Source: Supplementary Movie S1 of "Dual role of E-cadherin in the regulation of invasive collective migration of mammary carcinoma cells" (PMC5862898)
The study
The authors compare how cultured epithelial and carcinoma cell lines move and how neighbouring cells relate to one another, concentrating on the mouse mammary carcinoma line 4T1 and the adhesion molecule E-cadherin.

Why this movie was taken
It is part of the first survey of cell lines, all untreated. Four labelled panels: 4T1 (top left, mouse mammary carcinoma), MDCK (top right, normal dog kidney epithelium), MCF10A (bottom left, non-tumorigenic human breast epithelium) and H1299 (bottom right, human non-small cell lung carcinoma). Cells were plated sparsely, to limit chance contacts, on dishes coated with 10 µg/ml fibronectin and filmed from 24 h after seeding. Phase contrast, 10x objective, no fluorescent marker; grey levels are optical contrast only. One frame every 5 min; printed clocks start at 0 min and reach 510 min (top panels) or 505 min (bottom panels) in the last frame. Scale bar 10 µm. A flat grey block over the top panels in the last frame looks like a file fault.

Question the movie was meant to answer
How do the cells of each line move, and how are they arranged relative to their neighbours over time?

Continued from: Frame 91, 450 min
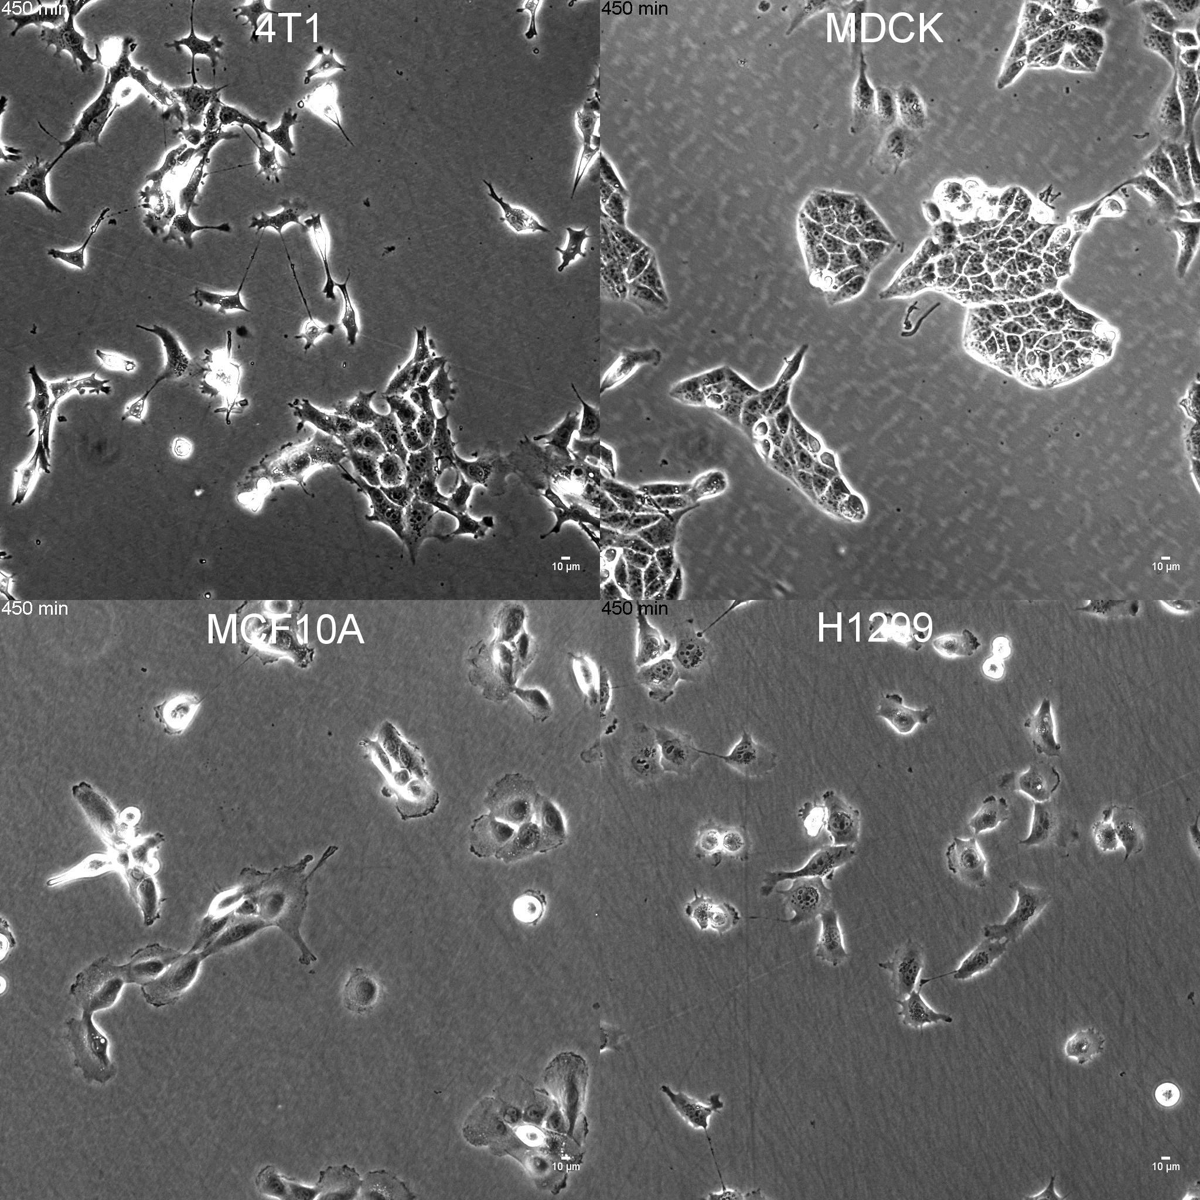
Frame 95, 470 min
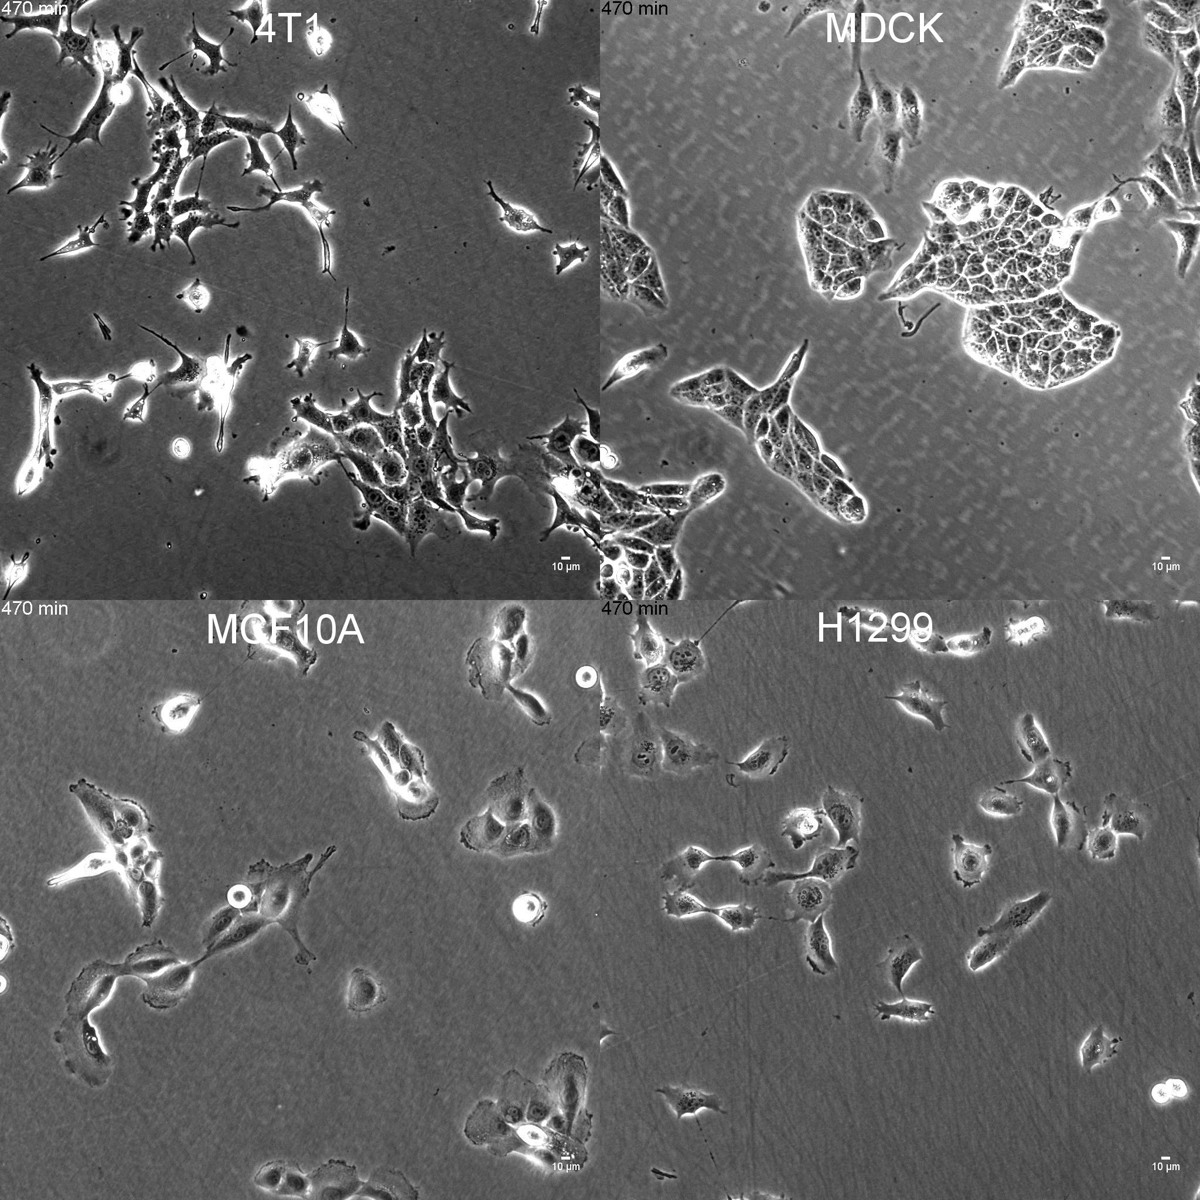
4T1 cells now give up the arch's tethers while the remaining piece is reclaimed by the upper cluster. The left cell's thread is gone by 455 min and that cell later rounds up alone. The right-hand chain parts by 460, and the middle cell's thread follows by 465, leaving the two lower cells as a pair whose own contact thins. Threads that outlasted broad contacts were thus only temporary, probably failing as traction exceeded their hold. Meanwhile the arch's top cell reaches the cluster's arm through a thin link, and the cluster's refractile cells flatten into close, parallel rows. Elsewhere, the short loner beside the curved cell bridges it to the spiky group by 465. The lower sheet stays packed.

In H1299, both rounded pairs spread apart yet remain joined by narrow bridges, probably late division bridges rather than adhesive tethers; another rounded cell becomes two. An MCF10A cell rounds within the central group, perhaps for mitosis, without breaking it. MDCK islands hold as rounded cells flatten.

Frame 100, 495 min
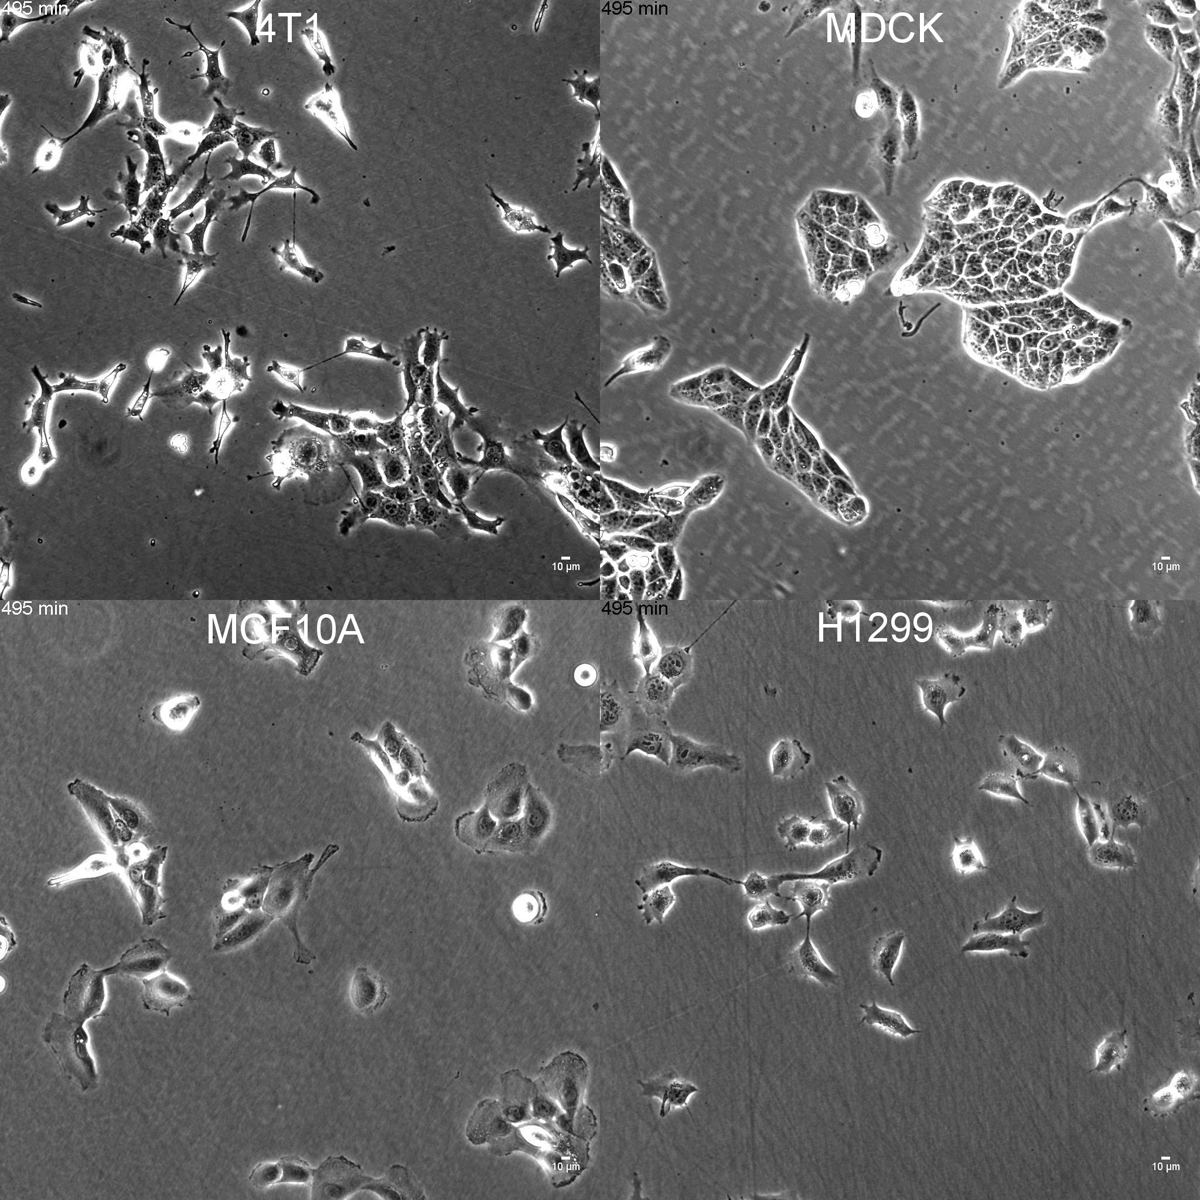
4T1 cells again draw stragglers in at some edges and pull apart at others. The cell that had rounded up alone after leaving the arch reaches out, joins the upper cluster's lower edge by about 485 min and stretches there, so its loss was temporary. The arch's lower cell instead shortens, separates from the top cell and by 495 hangs on a long, straight, probably taut thread. Two small cells above the lower sheet likewise draw apart on one. The short cell's bridge to the spiky group fails by 485, and the sheet's upper margin extends as an arm of linked cells, consistent with traction on contacts that still hold.

MCF10A loses a whole link in the same stepwise way: the lower chain's contact with the central group narrows to a fine thread by about 480, which survives to 490 and is gone by 495. The rounded cell in the central group appears to divide.

In H1299, the lower bridged pair separates and the upper stretches; one cell from each pair comes together, while the others join the nearby chain, so probable sisters soon change partners. MDCK cells round within intact islands.

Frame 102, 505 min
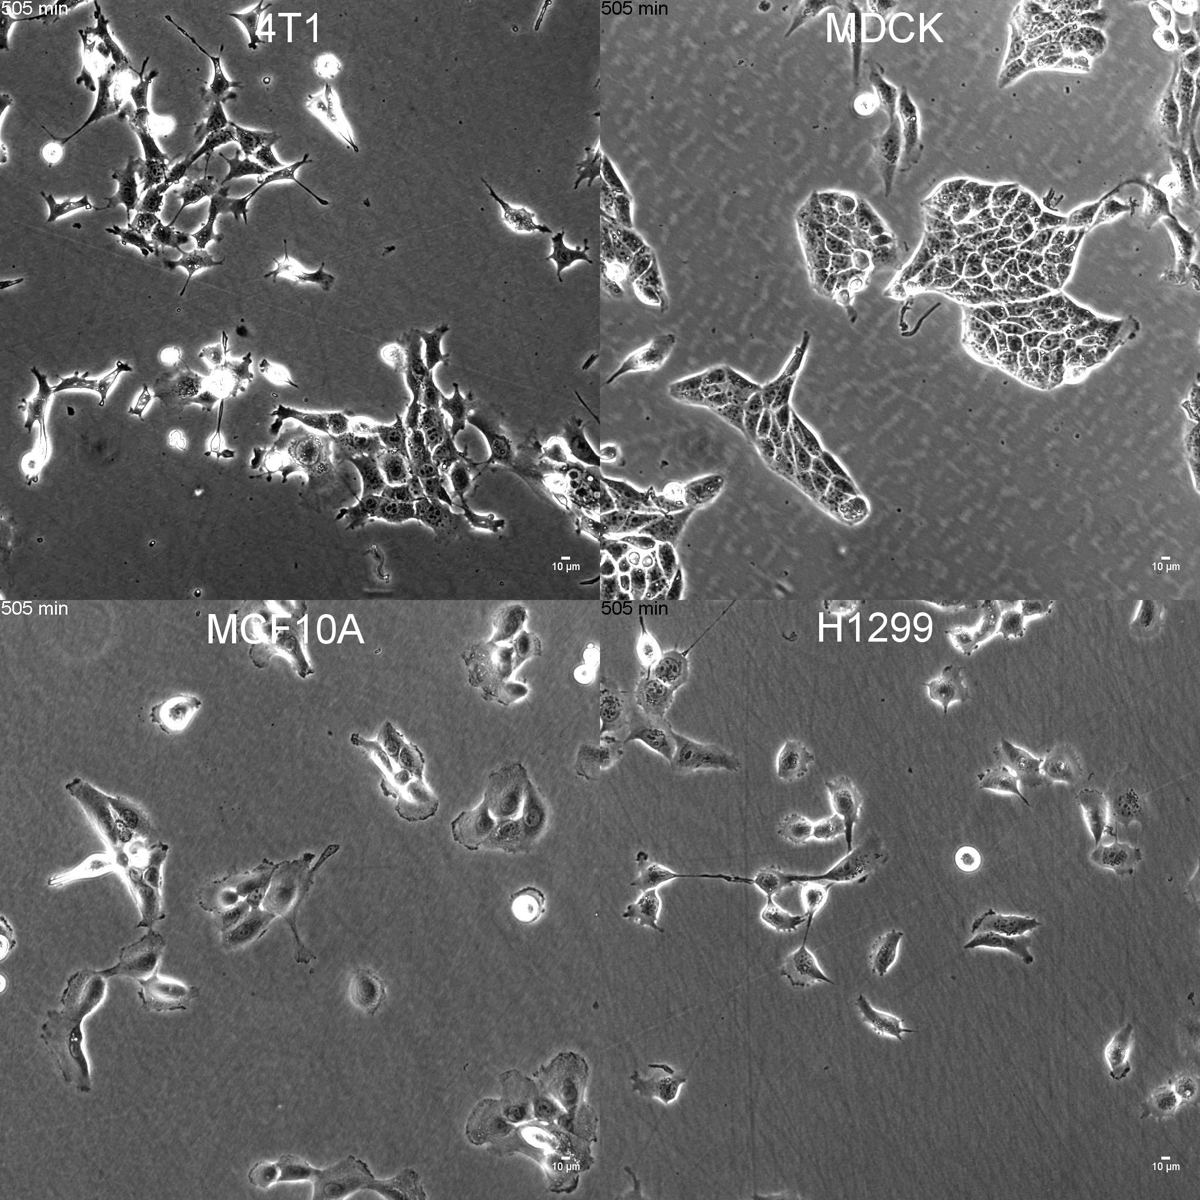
Failed tethers now return 4T1 cells to new neighbours as readily as to old ones. By 500 min the long thread from the arch's top cell is gone; its lower cell respreads alone, so tension probably exceeded the thread's hold. The two small cells above the lower sheet also lose their link by 500. One rounds against the sheet's upper arm and stays there, while the other shortens beside the spiky group, as expected if tension had held both stretched. The cell stretched from the upper cluster's lower edge draws back in, while another sends out a long, thin process.

An H1299 cell becomes a smooth sphere by 500, probably entering mitosis, and the chain's left arm thins into a longer thread without breaking. In MCF10A, an isolated round cell becomes two, probably by division, and the lower chain exchanges one partner for another: a cell of the chain advances a ruffled lamella that touches the tip of the left group by 505, only 10 min after the last thread to the central group was lost. MDCK cells flatten or resolve into probable daughters within intact islands, so division there still does not scatter neighbours.

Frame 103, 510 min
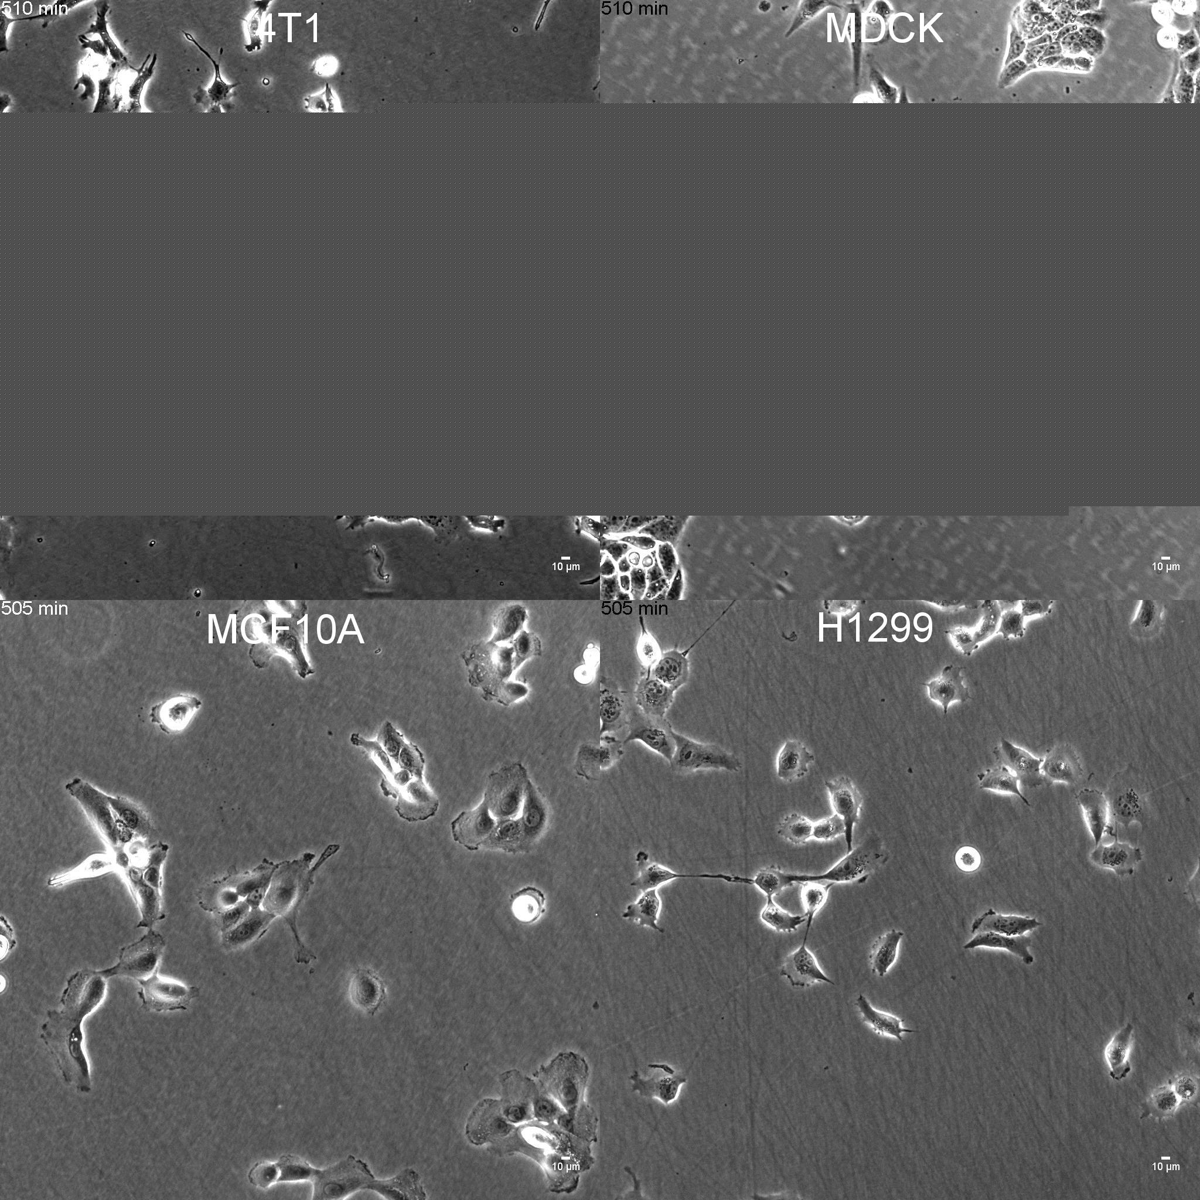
No new change of neighbours can be read from these last five minutes: a file fault hides most of the 4T1 and MDCK cells, and the MCF10A and H1299 panels repeat their 505 min image. In the strips still visible, the uppermost 4T1 cell keeps its long process and the rounded cell nearby stays round. The upper MDCK island keeps its outline, and two rounded cells, perhaps daughters, remain enclosed in the lower one.

Over the whole movie, 4T1 cells stayed grouped while repeatedly exchanging partners, so their contacts probably resist traction long enough to transmit pull, yet release: most links turned over within tens of minutes, while one thread between groups held for over two hours. MDCK neighbours in the larger islands stayed packed even through rounding and probable divisions, while those islands spread and joined. MCF10A groups lost or gained members only occasionally, and H1299 cells mostly met and parted in brief, loose chains. E-cadherin could explain part of this spectrum, but unlabelled, untreated cells cannot show its role, and differences in motility, substrate grip or cell density could contribute.

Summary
Integrin-based traction on fibronectin pulls cells apart, while junctions, probably cadherin-based, hold them together. Each line balances these differently. 4T1 cells form chains and clusters whose membership keeps changing. The lower chain packs into a sheet by 100–135 min; its thread to a neighbouring group lasts from about 80 to 215 min, and the two rejoin by about 435. Around the upper cluster, cells draw out taut threads, return or switch partners: a link lost at about 280 min is restored by 315, a trio packs together by 345, opens into an arch by 425, and loses its tethers at 455–465.

MDCK neighbours in the larger islands stay packed through rounding and probable divisions while the islands spread; an isolated one covers about 45% more area by 360 min. Two islands come edge to edge by about 100 min, a strand's tip cell reaches one by about 235, and edge cells later protrude. A small, loose MDCK group reshuffles more but stays together. MCF10A groups mostly persist while ruffling, gaining a pair by 115 min and a lone cell by 245, and losing one cell by 400 and the lower chain by 495. H1299 cells crawl, divide and form loose chains that soon break.

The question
The movie answers this largely. 4T1 cells move while linked in shifting chains and clusters, MDCK cells stay in cohesive islands that spread and join, MCF10A cells keep smaller groups with slow turnover, and H1299 cells mostly move singly, meeting briefly. Recognisable cell texture shifts over 15 min by a median of roughly 1 µm in MDCK, 1.5 µm in MCF10A, 6 µm in 4T1 and 11 µm in H1299, so 4T1 keep company while moving several times faster than the two normal lines. These are approximate, because cells that change shape too much cannot be matched.

Contact lifetimes were followed only for a few links, and some identities are lost when cells overlap or round. Rounding alone does not prove mitosis, since interphase cells also round when substrate adhesion is partly lost (PMC10165398). Without labelling or perturbation, E-cadherin's role is untested here; in a companion movie of the study, 4T1 cells with E-cadherin knocked down still sit in groups, so grouping alone cannot report it. The 510 min frame adds almost nothing.

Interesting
1. 4T1 threads precede both reunion and loss. They may be load-bearing tethers left by incomplete separation. I am fairly sure they bear tension, but less sure of their composition, since some could be division bridges, as in the H1299 sisters that divide at 30–40 min and crawl apart on one. Imaging E-cadherin, actin and midbody markers, then cutting threads with a laser to measure recoil, would test this.

2. MDCK islands lose their smooth rims as they join and edge cells protrude (100–425 min). Local weakening of a contractile rim might permit spreading. The shape change is clear; the cause is a guess. Imaging actin and active myosin at the rim, with local myosin inhibition, would test it.

3. 4T1 cells form a packed sheet beside open, changing chains in one dish. Junction strength might vary among cells, or crowding might simply stabilise contacts. The coexistence is clear; the explanation is uncertain. Tracking cells that move between the two, with tagged E-cadherin and controlled local density, could separate these.

